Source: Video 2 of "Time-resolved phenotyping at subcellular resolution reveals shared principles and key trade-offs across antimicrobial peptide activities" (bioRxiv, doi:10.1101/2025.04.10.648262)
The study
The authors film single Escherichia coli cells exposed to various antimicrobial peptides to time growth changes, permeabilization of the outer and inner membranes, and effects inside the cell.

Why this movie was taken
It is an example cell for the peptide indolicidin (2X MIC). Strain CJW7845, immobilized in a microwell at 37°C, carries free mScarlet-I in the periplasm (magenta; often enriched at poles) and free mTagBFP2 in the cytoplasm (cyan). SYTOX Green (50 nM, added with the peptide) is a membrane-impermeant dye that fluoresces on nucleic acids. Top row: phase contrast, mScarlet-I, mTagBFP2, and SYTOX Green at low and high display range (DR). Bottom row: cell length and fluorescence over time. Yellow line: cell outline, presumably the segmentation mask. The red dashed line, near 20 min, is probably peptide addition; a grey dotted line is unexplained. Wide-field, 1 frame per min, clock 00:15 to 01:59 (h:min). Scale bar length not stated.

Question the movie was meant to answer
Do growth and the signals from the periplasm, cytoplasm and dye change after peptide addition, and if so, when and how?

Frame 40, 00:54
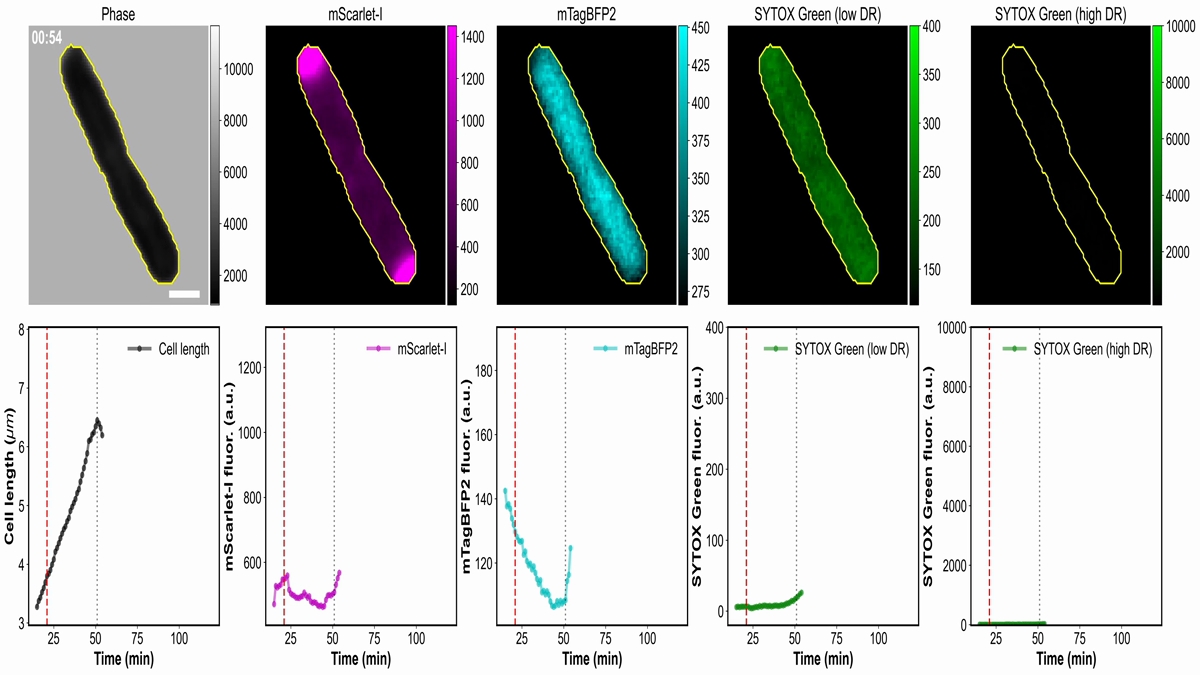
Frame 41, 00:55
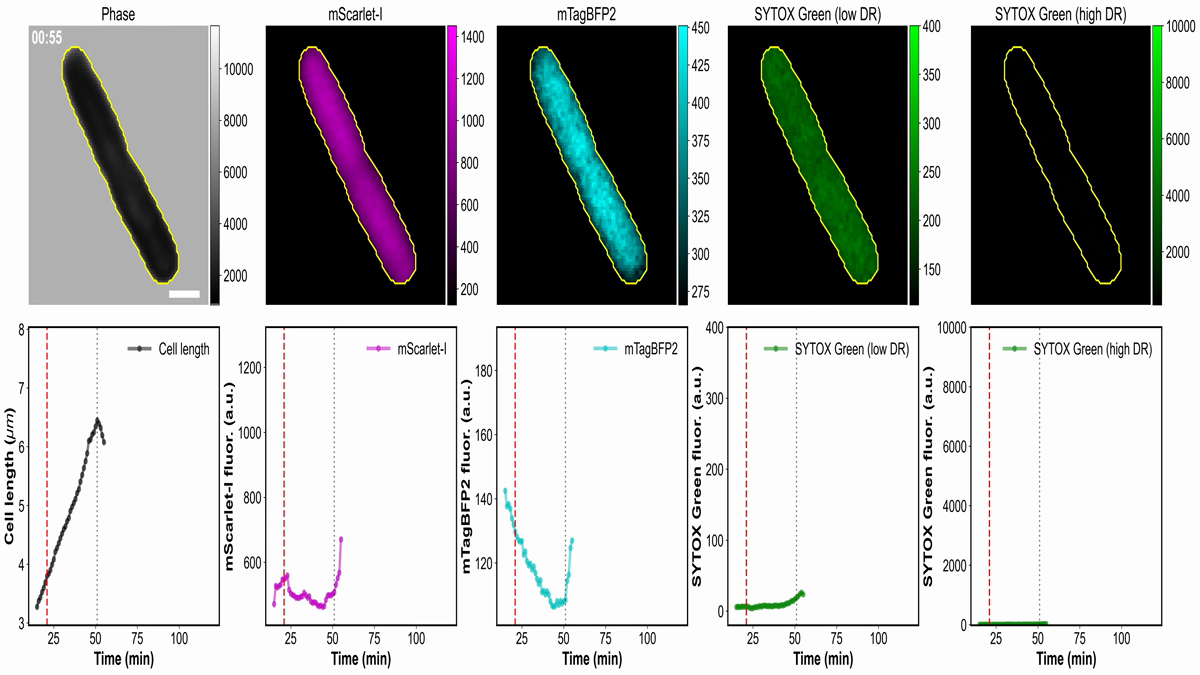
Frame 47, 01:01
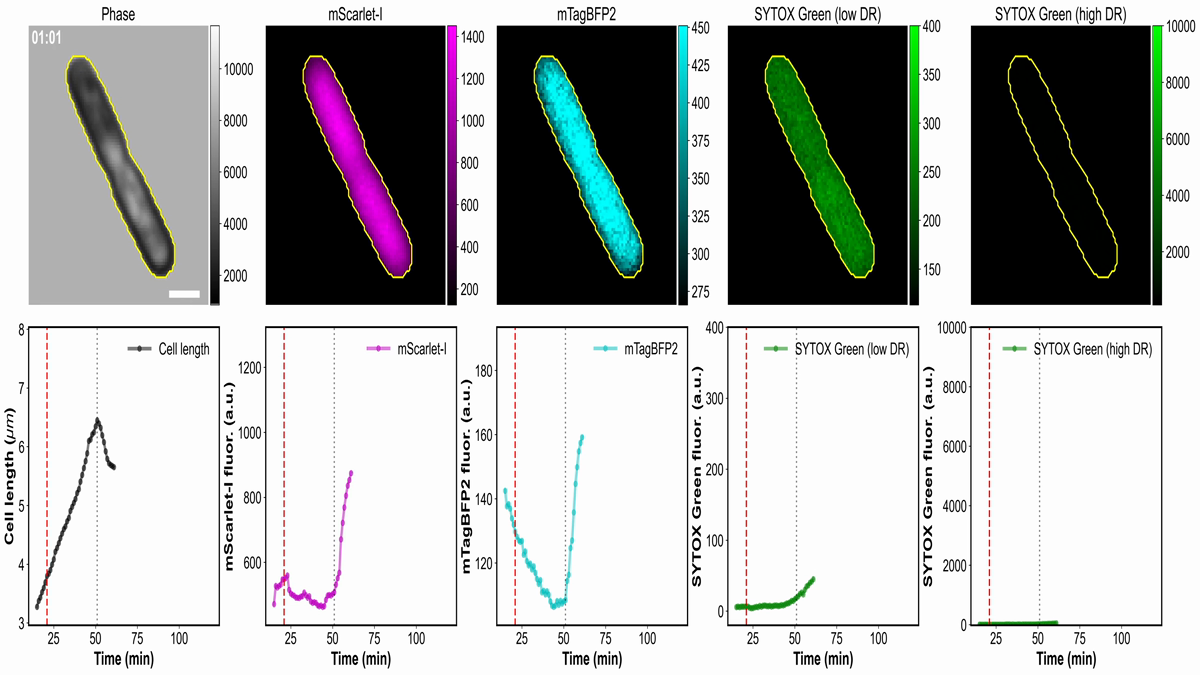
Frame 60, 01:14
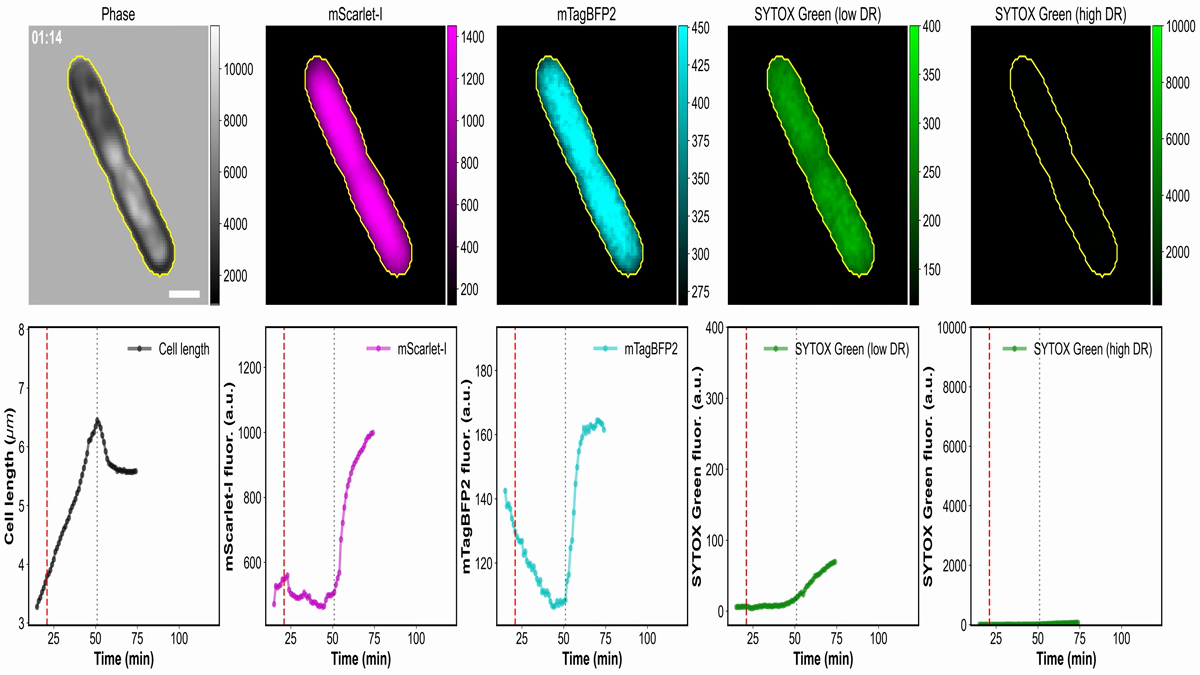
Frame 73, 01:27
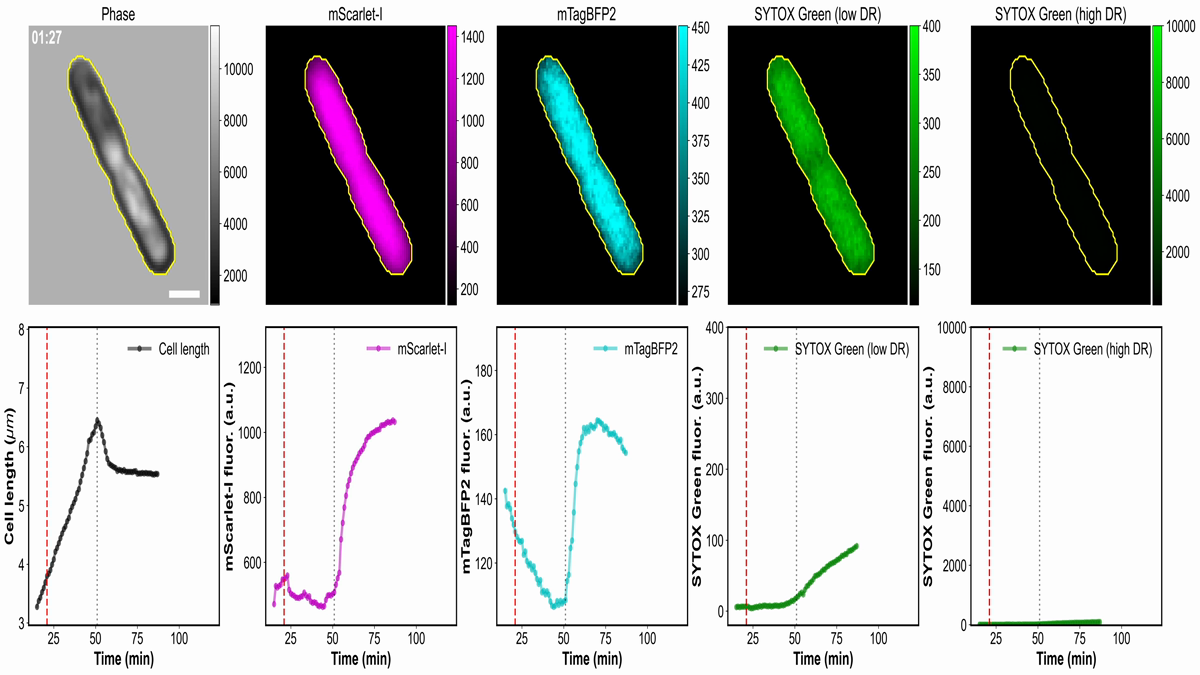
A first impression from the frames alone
Both fluorescent proteins brighten after growth stops, faster than their earlier net accumulation. Frames: mean mTagBFP2 rises from about 108 to 160 and mScarlet-I from about 500 to 875 by 01:01. The mTagBFP2 rise starts near 00:52, before mScarlet-I relocates. Taking mean times length as a rough total, whole-cell mTagBFP2 gained about 40% over the 33 min before arrest but about 25% in the roughly 10 min after it. By the same estimate, total mScarlet-I rises more than three times faster after arrest than its average before. Unchanged synthesis plus shrinkage therefore does not explain the rise. Inference: candidates are a burst of chromophore maturation if oxygen rises when respiration fails, a changed chromophore environment, or altered light collection as the interior changes optically. mScarlet-I's half-time near 6 min is shorter than its reported maturation time.

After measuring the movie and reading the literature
Dying bacterium brightens faster than protein had accumulated
In the one indolicidin-treated E. coli cell filmed, both fluorescent proteins brightened for about ten minutes after growth stopped, at two to three times their previous rate; the authors report the brightening and put it down to late-maturing protein and shrinkage, and the part this may not explain is no larger than the error of my test.

First, the limits. This is one cell. The tests that would separate maturation, brightness per molecule and light collection are not in these files, and my one test of a true surplus of light came out against it.

A cell given indolicidin grows for half an hour, stops, shrinks and mixes its periplasmic and cytoplasmic reporters. The first reader noticed that both proteins brighten faster than they had been accumulating. That is correct. Total mTagBFP2 (mean times mask area) gains 46% in the 36 min before arrest and 25% in the 10 min after. Against the last 11 min before arrest, the fairer baseline, rates rise 2.2-fold for mTagBFP2 and 2.6-fold for mScarlet-I.

Part of this is not new fluorophore. Shrinkage raises the mean 1.17-fold by 01:01. mScarlet-I jumps 14% in the one frame in which it leaves the poles; 4 of 4 class II cells plotted also step up when the inner membrane opens long after arrest, though the TM1 cell dips first. The reader's 6-min half-time mixes these effects.

Does the rest exceed what unchanged output would give? Only briefly. Forward extrapolation leaves 8-12% extra mTagBFP2 at 01:03, and a deficit of 1-8% at 01:15. Applied to arbitrary times during growth, the same calculation errs by up to 11%, and up to 15% for mScarlet-I. The doubled rate is seen; a lasting surplus is not. A fixed-rate maturation model still cannot raise flux after synthesis stops, but when synthesis stopped is unknown, and the peak rate coincides with loss of phase darkness, when light collection may change. The rise is even across the cell width, which disfavours refocusing but not a uniform gain.

The paper reports the brightening for this very video and attributes it to delayed maturation, exacerbated by shrinkage; Fig 2G plots it. Its other example cells are uneven. Among three type B cells, Indo shows a clear mTagBFP2 burst, TM1 a small one that shrinkage nearly covers, and HBD-3 none. Among four class II cells, mTagBFP2 falls around arrest in three and rises about threefold in DJK-5. One general statement does not fit them all, but cells that arrest slowly are imperfect controls.

Post-arrest maturation in E. coli is established. The oxygen idea is untested here. What is left is a rate comparison in one cell. Mean-times-area traces for the 103 permeabilized indolicidin cells, aligned to arrest, would show whether it is general.

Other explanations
1. Delayed maturation plus shrinkage alone (the paper), about 17%. For: mTagBFP2 total at 01:15 does not exceed a constant-flux forecast; in TM1 shrinkage nearly covers the mTagBFP2 rise (about 0.68 to 0.83 while length falls 5.1 to 4.5 um). Against: early flux doubles; HBD-3 mTagBFP2 does not rise; in 3 of 4 class II cells (PR-39, Bac7, Tur1A) mTagBFP2 only falls around arrest. Those arrest slowly, so the comparison is imperfect (median delay 3 min for Indo, 14-26 min for those three).
2. Faster maturation on membrane failure (oxygen, redox), about 10%. For: both proteins together; a check offers oxygen availability as a published hypothesis for maturation speed in E. coli. Against: no oxygen data; sparse cells in PDMS microwells are unlikely to lack oxygen (inference); HBD-3 lacks the mTagBFP2 burst.
3. Brightness per molecule changes, about 5%. A check shows such a change under translation inhibition, but downward; two unlike chromophores would have to change together.
4. Extra synthesis around arrest, about 4%. For: totals steepen from 00:44; DJK-5 (class II) mTagBFP2 rises about threefold as growth slows, so reporter output can climb near arrest without IM opening. Against: peak rate comes as the membrane opens to protein.
5. Autofluorescence, focus, segmentation or SYTOX bleed-through alone, about 4%. Blue autofluorescence cannot raise mScarlet-I; the profile rises evenly; SYTOX keeps rising while mTagBFP2 falls.

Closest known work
Nearest: the source preprint itself, 10.1101/2025.04.10.648262 (opened): same cell, same rise, attributed to maturation and shrinkage. Left as new: only the comparison of rates before and after arrest.
PMC3796512 Hebisch 2013 (opened in passages): GFP and mCherry in E. coli keep rising after chloramphenicol through maturation; oxygen availability is a hypothesis for variable rates. Differs: translation inhibitor, no membrane damage, GFP rise described as small.
PMC13622061 (opened in passages): FP output per molecule changes under translation inhibition. Same caution; opposite sign, steady state, other reporter.
PMC5509375 (search abstract only): LL-37 oxidative bursts in single E. coli around permeabilization; other readout.
PMC12134211 (search abstract only): maturation times of 84 red FPs in E. coli; not opened, so I quote no mScarlet-I time.
Balleza 2018: seen only as a citation.

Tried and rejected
My first draft called a roughly 10% excess at 01:03 real. The pseudo-arrest control gives errors of that size, and the mTagBFP2 excess is gone by 01:15, so I withdrew it. I also withdrew 'at least' for that excess. Refocusing alone rejected on the even profile rise; display saturation because plotted means are used; SYTOX bleed-through because SYTOX and mTagBFP2 diverge. First phase and profile script failed on a crop (NaNs), redone; first tick search missed axes, redone in a check. The mScarlet-I 6-min half-rise is not a maturation measure: it mixes shrinkage, a relocation step and new light. Figs S3 and S5 were read by eye. Searches found nothing nearer.

